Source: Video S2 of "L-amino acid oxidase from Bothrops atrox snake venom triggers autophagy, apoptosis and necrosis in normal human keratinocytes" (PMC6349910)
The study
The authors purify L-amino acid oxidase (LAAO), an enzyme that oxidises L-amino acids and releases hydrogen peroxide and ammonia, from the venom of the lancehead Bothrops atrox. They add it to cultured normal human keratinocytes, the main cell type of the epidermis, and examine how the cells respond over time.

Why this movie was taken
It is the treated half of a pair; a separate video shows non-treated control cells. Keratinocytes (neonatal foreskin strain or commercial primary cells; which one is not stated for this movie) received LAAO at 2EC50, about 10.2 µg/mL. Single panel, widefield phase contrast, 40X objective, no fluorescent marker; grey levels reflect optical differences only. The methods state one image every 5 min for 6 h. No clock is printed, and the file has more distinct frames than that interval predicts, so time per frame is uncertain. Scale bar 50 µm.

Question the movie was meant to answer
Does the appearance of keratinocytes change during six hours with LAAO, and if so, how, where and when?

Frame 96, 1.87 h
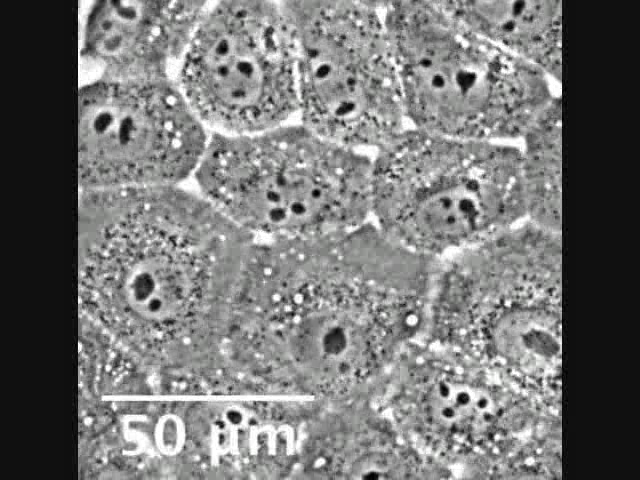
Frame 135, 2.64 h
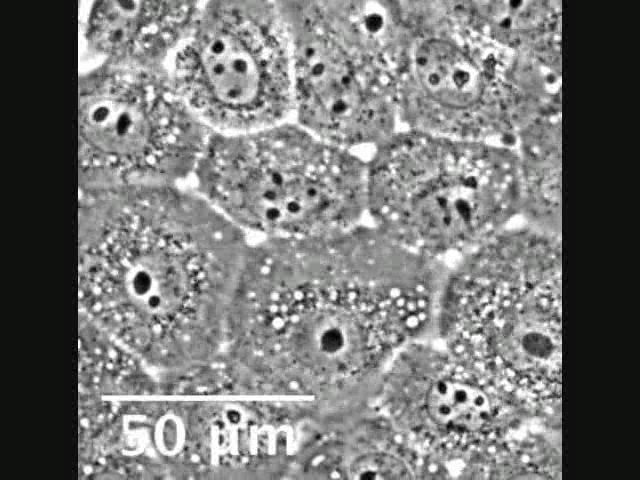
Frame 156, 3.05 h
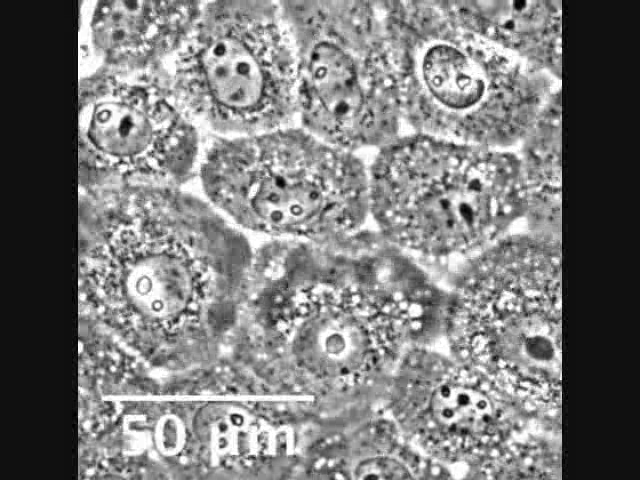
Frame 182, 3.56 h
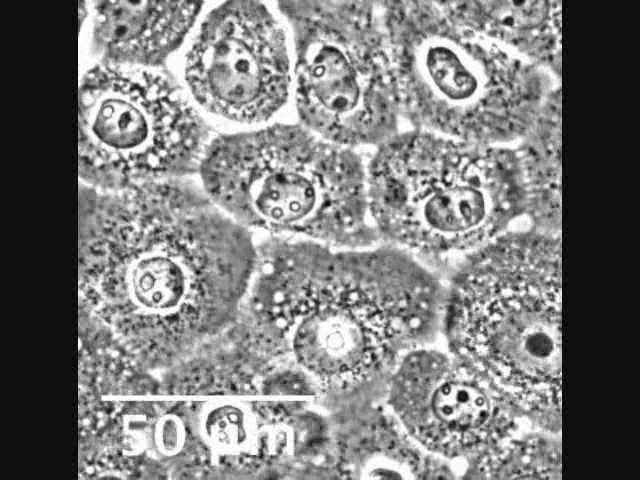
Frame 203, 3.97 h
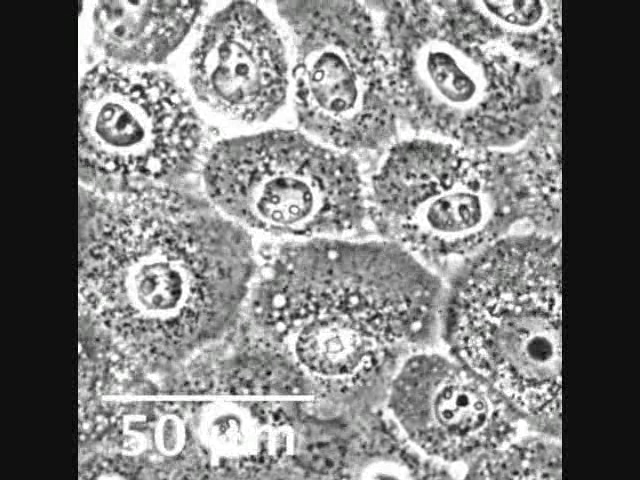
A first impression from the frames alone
Organelle traffic freezes before the nucleus collapses, and the order of freezing partly predicts the order of collapse. Seen (earlier notes, full image series): granules in most cells become fixed between about 2.0 and 2.4 h, while clear nuclear shrinkage starts only near 3 h. The upper right cell slows first and collapses first. The right neighbour slows near 5.2 h and has not clearly collapsed by 6 h. The untreated companion keeps moving. Known: peroxide can inhibit glycolysis and oxidise cytoskeletal proteins. Inference: transport arrest marks an energy or cytoskeletal failure that commits each cell to die. It may be a label-free early readout, about an hour ahead of nuclear change.

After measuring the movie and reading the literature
Cell traffic slows sharply before poisoned nuclei collapse
In skin cells given a peroxide-making snake venom enzyme, granules inside nine of nine collapsing cells nearly stopped moving from one image to the next before the nucleus visibly changed, but a slow creep went on longer and the order of stopping did not reliably predict the order of collapse.

Two parts of the original claim fail or weaken. The freeze is not complete by 2.4 h: over 30-min intervals 70% of granules are in place before the first nuclear change in only 2 of 9 collapsing cells, or 4 of 9 when smooth cell deformation is removed. And the order of freezing does not reliably predict the order of collapse: rank correlations run from -0.28 to 0.77 across measures.

What survives is narrower. Keratinocytes normally shuffle their granules. From one image to the next, 5 min apart, only about 0.1-0.35 of treated cells' granules are in place during the first hour. Nine cells pass one half between 1.5 and 2.1 h. This precedes the first nuclear change, at 2.7-3.5 h, in 9 of 9 collapsing cells at the 50, 70 and 80% thresholds, but in 5 of 9 at 90%. Median leads are 1.3, 1.1, 1.0 and 0.5 h in that order.

The control supports a treatment effect: over 30 min no control cell of seven exceeds 0.27-0.28 in place. Over 5 min one reaches 0.62, so the short interval alone is less clean. The result is not rising contrast: stopped cells cut to early contrast, blurred and noised score 0.79-0.99, far above real early images at 0.13-0.27.

The right neighbour is a single informative cell. It begins to slow soon after the others, at 2.0-2.4 h, but reaches 90% only at 5.1 h and has not collapsed by 6 h. It fits a link between arrest and collapse, and equally a weaker dose or a hardier cell.

Vacuole swelling is an incomplete explanation, since one vacuole-filled control cell and the right neighbour keep moving. Peroxide-driven transport failure is likeliest, but no energy, peroxide or cytoskeletal label was used. Catalase rescues viability at 24 h (Fig. 3c); whether it rescues movement is unknown.

'Commits each cell to die' is unsupported. In neurons, azide stopped transport with full recovery and no degeneration, while peroxide inhibited transport hours before damage. That paper, PMC3407799, is the nearest known result. The source paper, including Figs 3, 4 and S4, reports vesicles and pyknosis but not motion in what I read.

One treated field exists, nuclear scoring was by eye and unblinded, and nothing here repeats the result. Catalase added before and after arrest, over many fields, is the deciding test.

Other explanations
1. Focus, contrast or compression artefact (about 3%). Tested on 7 cells: in the six collapsing ones, stopped images cut to early contrast, blurred and noised still give 0.79-0.99 in place, against 0.13-0.27 in real early images; R in the same treatment stays 0.53-0.57. Part of the correlation rise is contrast: nuclear correlation rises too.

2. Swelling makes granules too large to move (about 15% as main cause). For: vesicles enlarge at about 1.5-2 h, the same window. Against: one vacuole-filled control cell keeps moving (c1) and vacuolated R still moves at 2-4 h; these are two cells. My vesicle timing was unusable (rho -0.20 with freeze).

3. Arrest and collapse are parallel results of one upstream injury (about 65%; compatible with the best account). For: unstable order; R slows with the others but does not collapse.

4. Cells already permeable at arrest (about 15%). Against: paper's Sytox rise is significant only from 12 h, in other cells. No dye here.

5. Treatment-independent bath change such as cooling (about 7%). R's longer movement in the same field argues against a uniform stop, but its early slowing coincides with the rest.

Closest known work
Nearest, opened: PMC3407799 (passages). Peroxide inhibits mitochondrial and vesicle transport in rat hippocampal neurons hours before axon degeneration, with partial mitochondrial and full vesicle recovery after removal; azide mimics it reversibly without degeneration. Same: oxidative stress, arrest before visible damage. Left as new: unlabelled granules in LAAO-treated keratinocytes, with loss of fast movement before nuclear change in 9 of 9 cells.

PMC7946422 (passages opened): cobra LAAO on HeLa, live imaging, blebbing from about 5 h, catalase protects; no organelle motion in passages read.
PMC10331595 (passages opened): cobra LAAO in cancer cells, morphology at 24 and 48 h.
Not opened, search openings only: PMC10209042 (cell mechanics and ATP), PMC9005622 (label-free mass transport), PMC11223688 and PMC12642996 (dynamic OCT motility).

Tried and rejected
Order predicts order: run at many thresholds, two lags and with deformation removed; unstable. Leave-one-out at the most favourable threshold gave 0.66-0.88, at 70% 0.47-0.89, so the favourable value was not kept as the result. Complete freeze by 2.4 h: rejected by the 30-min lag. Raw correlation alone: contrast-inflated. Automatic vesicle onset and dark-nucleolus area: too noisy. Halo at 30% rise: unrelated to other nuclear measures; R's late halo count comes from granules in its box. The last 0.4 h is unsafe because sharpness drops. A first run of the 30-min test returned nothing and was repeated. Two searches were refused for lack of quota.

